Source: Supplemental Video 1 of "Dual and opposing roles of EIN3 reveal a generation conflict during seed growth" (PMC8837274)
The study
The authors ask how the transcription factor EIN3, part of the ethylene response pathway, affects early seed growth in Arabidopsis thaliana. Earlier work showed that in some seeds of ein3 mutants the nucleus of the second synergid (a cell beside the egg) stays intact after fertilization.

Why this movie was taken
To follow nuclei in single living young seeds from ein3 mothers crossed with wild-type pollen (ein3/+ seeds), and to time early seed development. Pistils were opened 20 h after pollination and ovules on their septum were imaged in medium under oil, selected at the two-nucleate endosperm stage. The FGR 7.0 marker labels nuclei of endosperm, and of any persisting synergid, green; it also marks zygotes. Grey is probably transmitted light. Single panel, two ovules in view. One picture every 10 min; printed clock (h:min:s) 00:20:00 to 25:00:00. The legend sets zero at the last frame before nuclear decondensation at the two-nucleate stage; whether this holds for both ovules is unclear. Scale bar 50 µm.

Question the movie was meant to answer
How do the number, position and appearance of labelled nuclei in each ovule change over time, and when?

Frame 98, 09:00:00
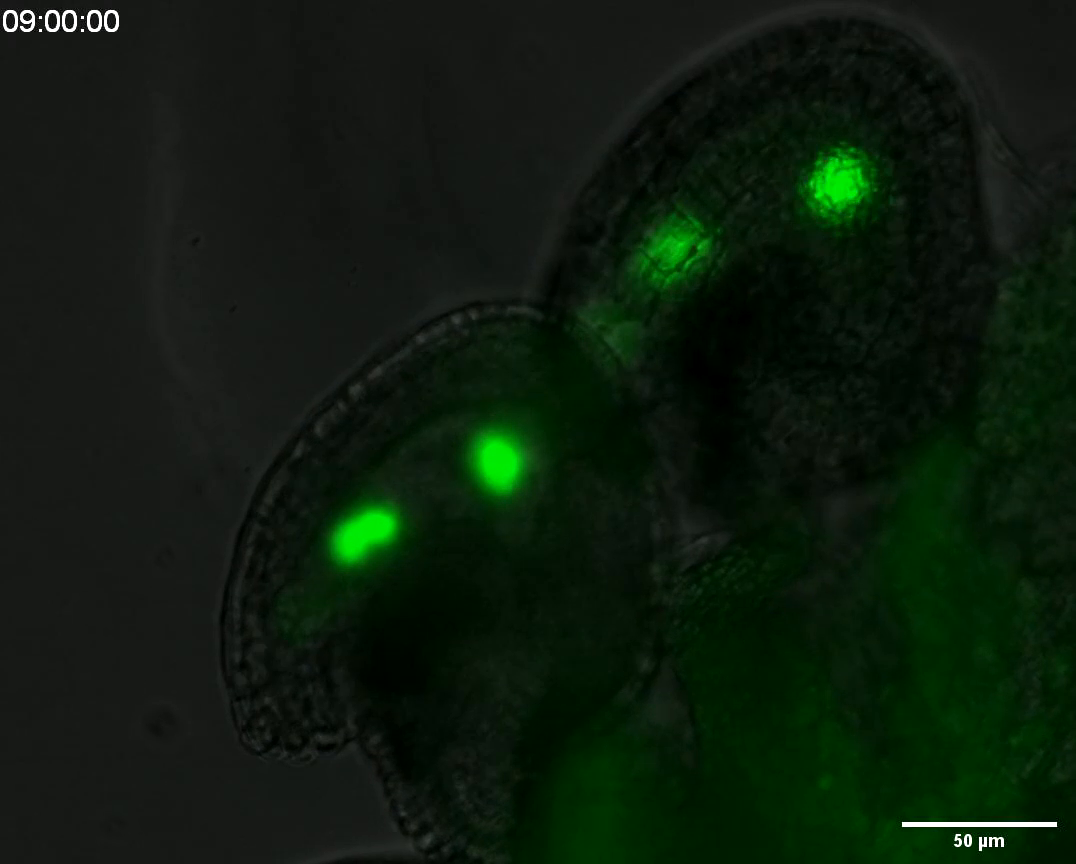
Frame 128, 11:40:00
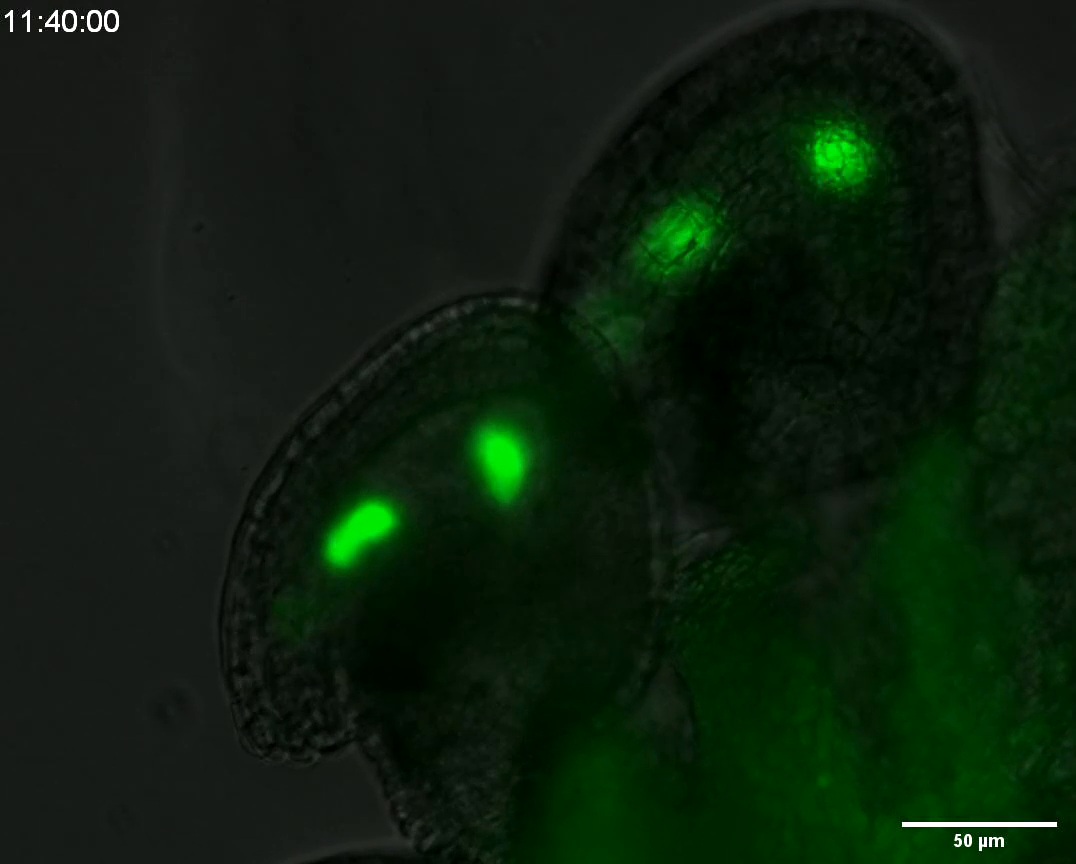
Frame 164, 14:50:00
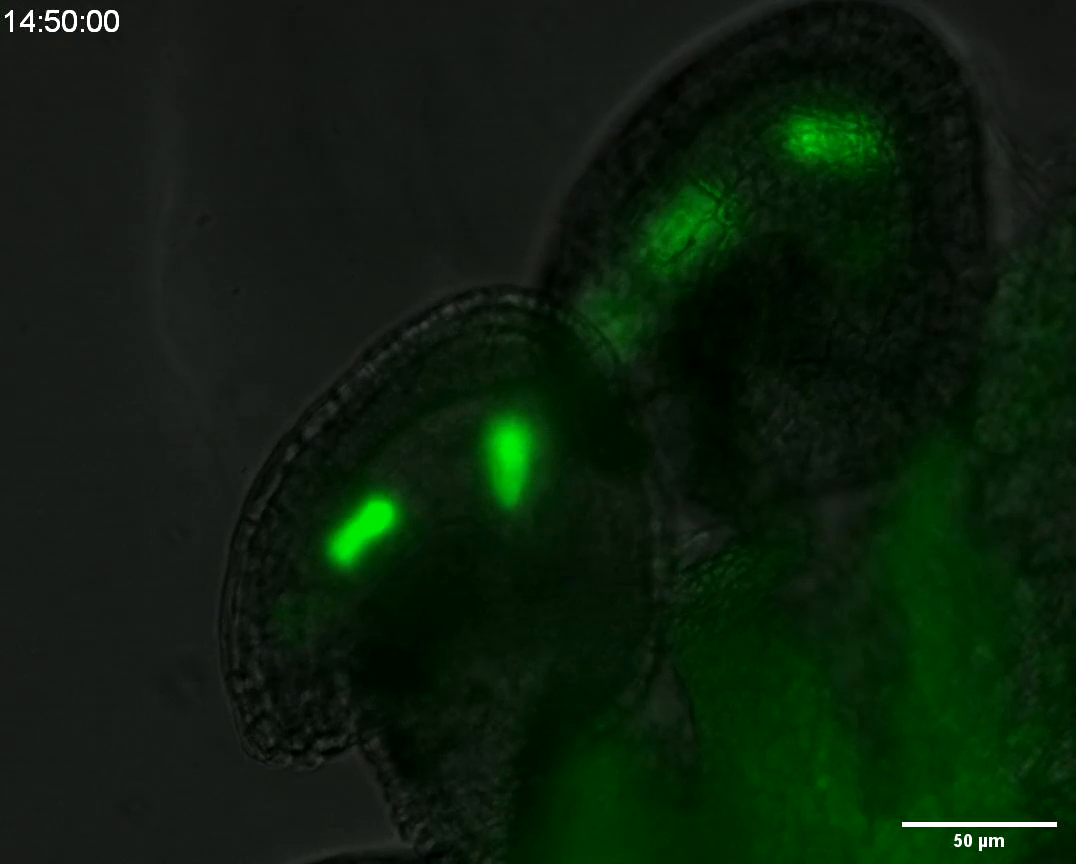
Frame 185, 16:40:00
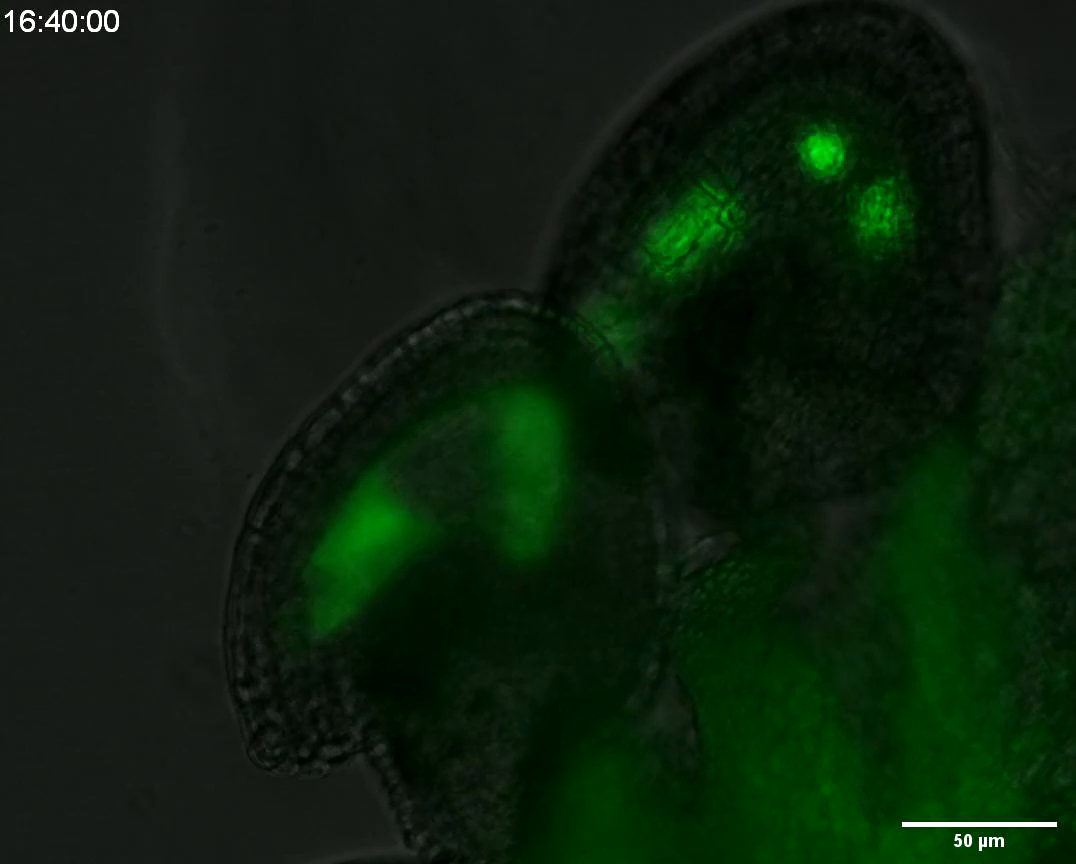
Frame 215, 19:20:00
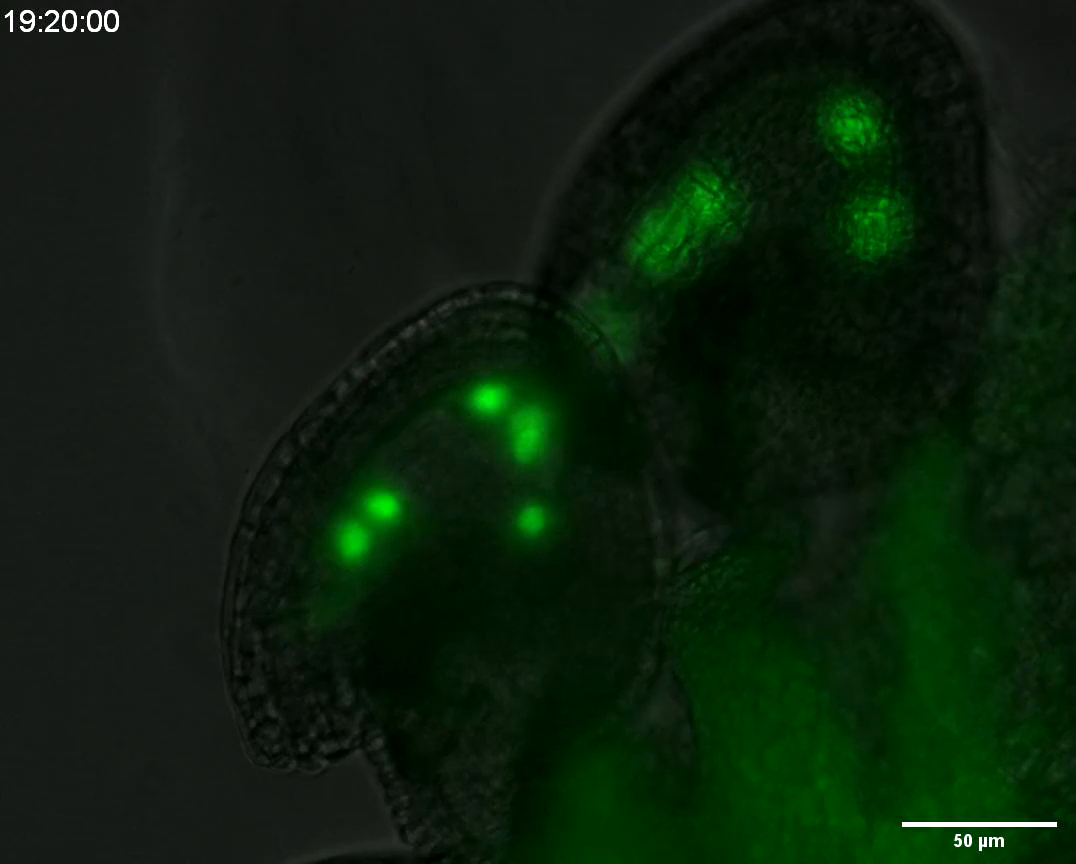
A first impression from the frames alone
The chalazal end leads mitotic entry in both seeds. Seen: in the upper seed the chalazal nucleus starts losing marker at 11:50, and the micropylar one disperses by 12:10. In the lower seed the chalazal group is already dimmer at 15:50 while the micropylar pair is still bright and sharp; both are dispersed by 16:00. The lower seed's first mitosis shows no lag at this sampling. Inference: two unconnected sacs showing the same polarity suggests a mitotic trigger that starts at the chalazal end or reaches threshold there first. A lag that appears only when nuclei are far apart would fit a spreading wave. Part of the lower seed's dimming could come from the chalazal sisters moving apart or changing depth.

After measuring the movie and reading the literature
Chalazal nuclei sometimes enter mitosis first
In 2 of 5 recorded early endosperm divisions (two of three Arabidopsis seeds), nuclei at the chalazal end, away from the embryo, released their marker about 10-20 minutes before those at the embryo end; the other 3, including one the first reader cited, showed no delay resolvable at one picture per 10 minutes.

The first endosperm nuclei of an Arabidopsis seed share one cytoplasm and are expected to divide nearly together. The marker lies in the nucleus between divisions and floods the cytoplasm when the nucleus breaks down, so its release times mitotic entry at each end of the sac.

What could not be tested comes first. There is no wild-type movie, no faster sampling and no depth information, so neither a fixed polarity nor a cause is established. Two tests that could be run went against a general chalazal lead: the order of nuclear re-formation is mixed, and the separation of the cytoplasm into pockets does not predict the lag.

In the upper seed the first reader is right. The chalazal nucleus starts to lose marker at 11:40-11:50 and is dispersed at 12:00, when the micropylar one is intact; that one disperses at 12:10. The lag is about 10-20 min. It is not fading or defocus: the signal spreads into surrounding cytoplasm and two chalazal nuclei re-form later.

In the lower seed the claim fails. Its chalazal group is dimmer at 15:50, but has been dimming for an hour as the sisters separate, while the micropylar pair is near display ceiling. Marker reaches the cytoplasm at both ends in the same picture, by similar amounts, and both are dispersed at 16:00. Its first mitosis has no resolved lag.

The companion movie gives the replicate. In its second mitosis the chalazal pair leaks by 15:10 and is dispersed at 15:20 with the micropylar nuclei still bright; they go at 15:30. Its first mitosis shows no lag.

Entry is therefore chalazal-first in 2 of 5 mitoses, micropylar-first in none, unresolved in three. Re-formation is chalazal-first in two, tied in one and micropylar-first in two. The lags occur at 55-57 um, but 53 um gave none, so a travelling wave is possible but unsupported. The safest reading is variable asynchrony in two seeds, with an unproved chalazal bias.

The paper prints the companion's split frame (Figure 1B, 13 h 50 min). The passages read do not mention order, and it takes one disintegration time per seed. Boisnard-Lorig 2001 on mitotic domains (title) and Brown 2003 on the first four mitoses (title) could not be read and may already describe it. I class it as a further case of known endosperm asynchrony.

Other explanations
(1) Fixed chalazal-first bias, including a mitotic wave from the chalaza (about 25%). For: both resolved entries are chalazal-first, at the two largest separations (55, 57 um); in the companion exit also leads by about 21 min. Against: 53 um gave no resolved lag; in the upper seed, which led at entry, exit was about 21 min later at the chalazal end (may be inflated by its two separating sisters). Distance is confounded with division number and vacuole growth; two groups of nuclei cannot show a wave.
(2) Offset clocks in two cytoplasmic pockets separated by the vacuole (about 15%). Tested: lowest signal on the brightest path between ends after breakdown, relative to the dimmer end, is 0.32 (upper, lag), 0.32 (companion second, lag), 0.31 (lower second, no lag), 0.34 (companion first, no lag), 0.57 (lower first, no lag). It does not separate lag from no lag, so I withdraw this as best explanation; the widefield 2D measure is weak.
(3) Focus, depth, saturation or sister separation. Rejected for the upper seed and companion second mitosis; accepted for most of the lower seed's apparent lead.
(4) ein3, synergid-derived nucleus or culture effect: not testable. One lag is in the seed with a synergid-derived nucleus; the upper seed showed none that I could identify, in a poor view.
(5) Sequential acquisition: both ends are in the same picture, so it cannot give 10 min.

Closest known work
Nearest paper opened: PMC8837274 (source): same movies, the split frame printed in Figure 1B, order not remarked in passages read. Left as new relative to it: the measured lag and its count of 2 of 5.
PMC7997040 (opened, keyword passages): live imaging of coenocytic nuclear divisions in the Arabidopsis female gametophyte; same kind of system, earlier stage, no pole-to-pole lag in passages read.
Likely closest but NOT opened: Boisnard-Lorig et al. 2001, PMC135513 (not in the open collection; title), whose title says syncytial endosperm is divided in mitotic domains; Brown et al. 2003, on the first four rounds of mitosis in Arabidopsis endosperm (title). Either may already describe this order.
PMC6258693, PMC5102630, PMC13164614, PMC3728435 (opened by keyword): no pole-order timing in passages returned; PMC13164614 notes that the later cellularization runs micropylar to chalazal.
PMC3813724, PMC3616919 (abstracts only): mitotic waves in the syncytial Drosophila embryo.

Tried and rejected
Peak brightness alone as a lag measure: misleading, because the lower seed's chalazal nuclei dim for an hour beforehand and micropylar ones are near ceiling. A simple distance law: 53 um without resolved lag against 55 um with lag. Separate pockets as cause: bridge ratio 0.31-0.34 with and without lag. A chalazal lead at exit: mixed, +21, +11, 0, -11, -21 min; earlier visual impression of slightly earlier chalazal foci in the lower seed is not borne out.

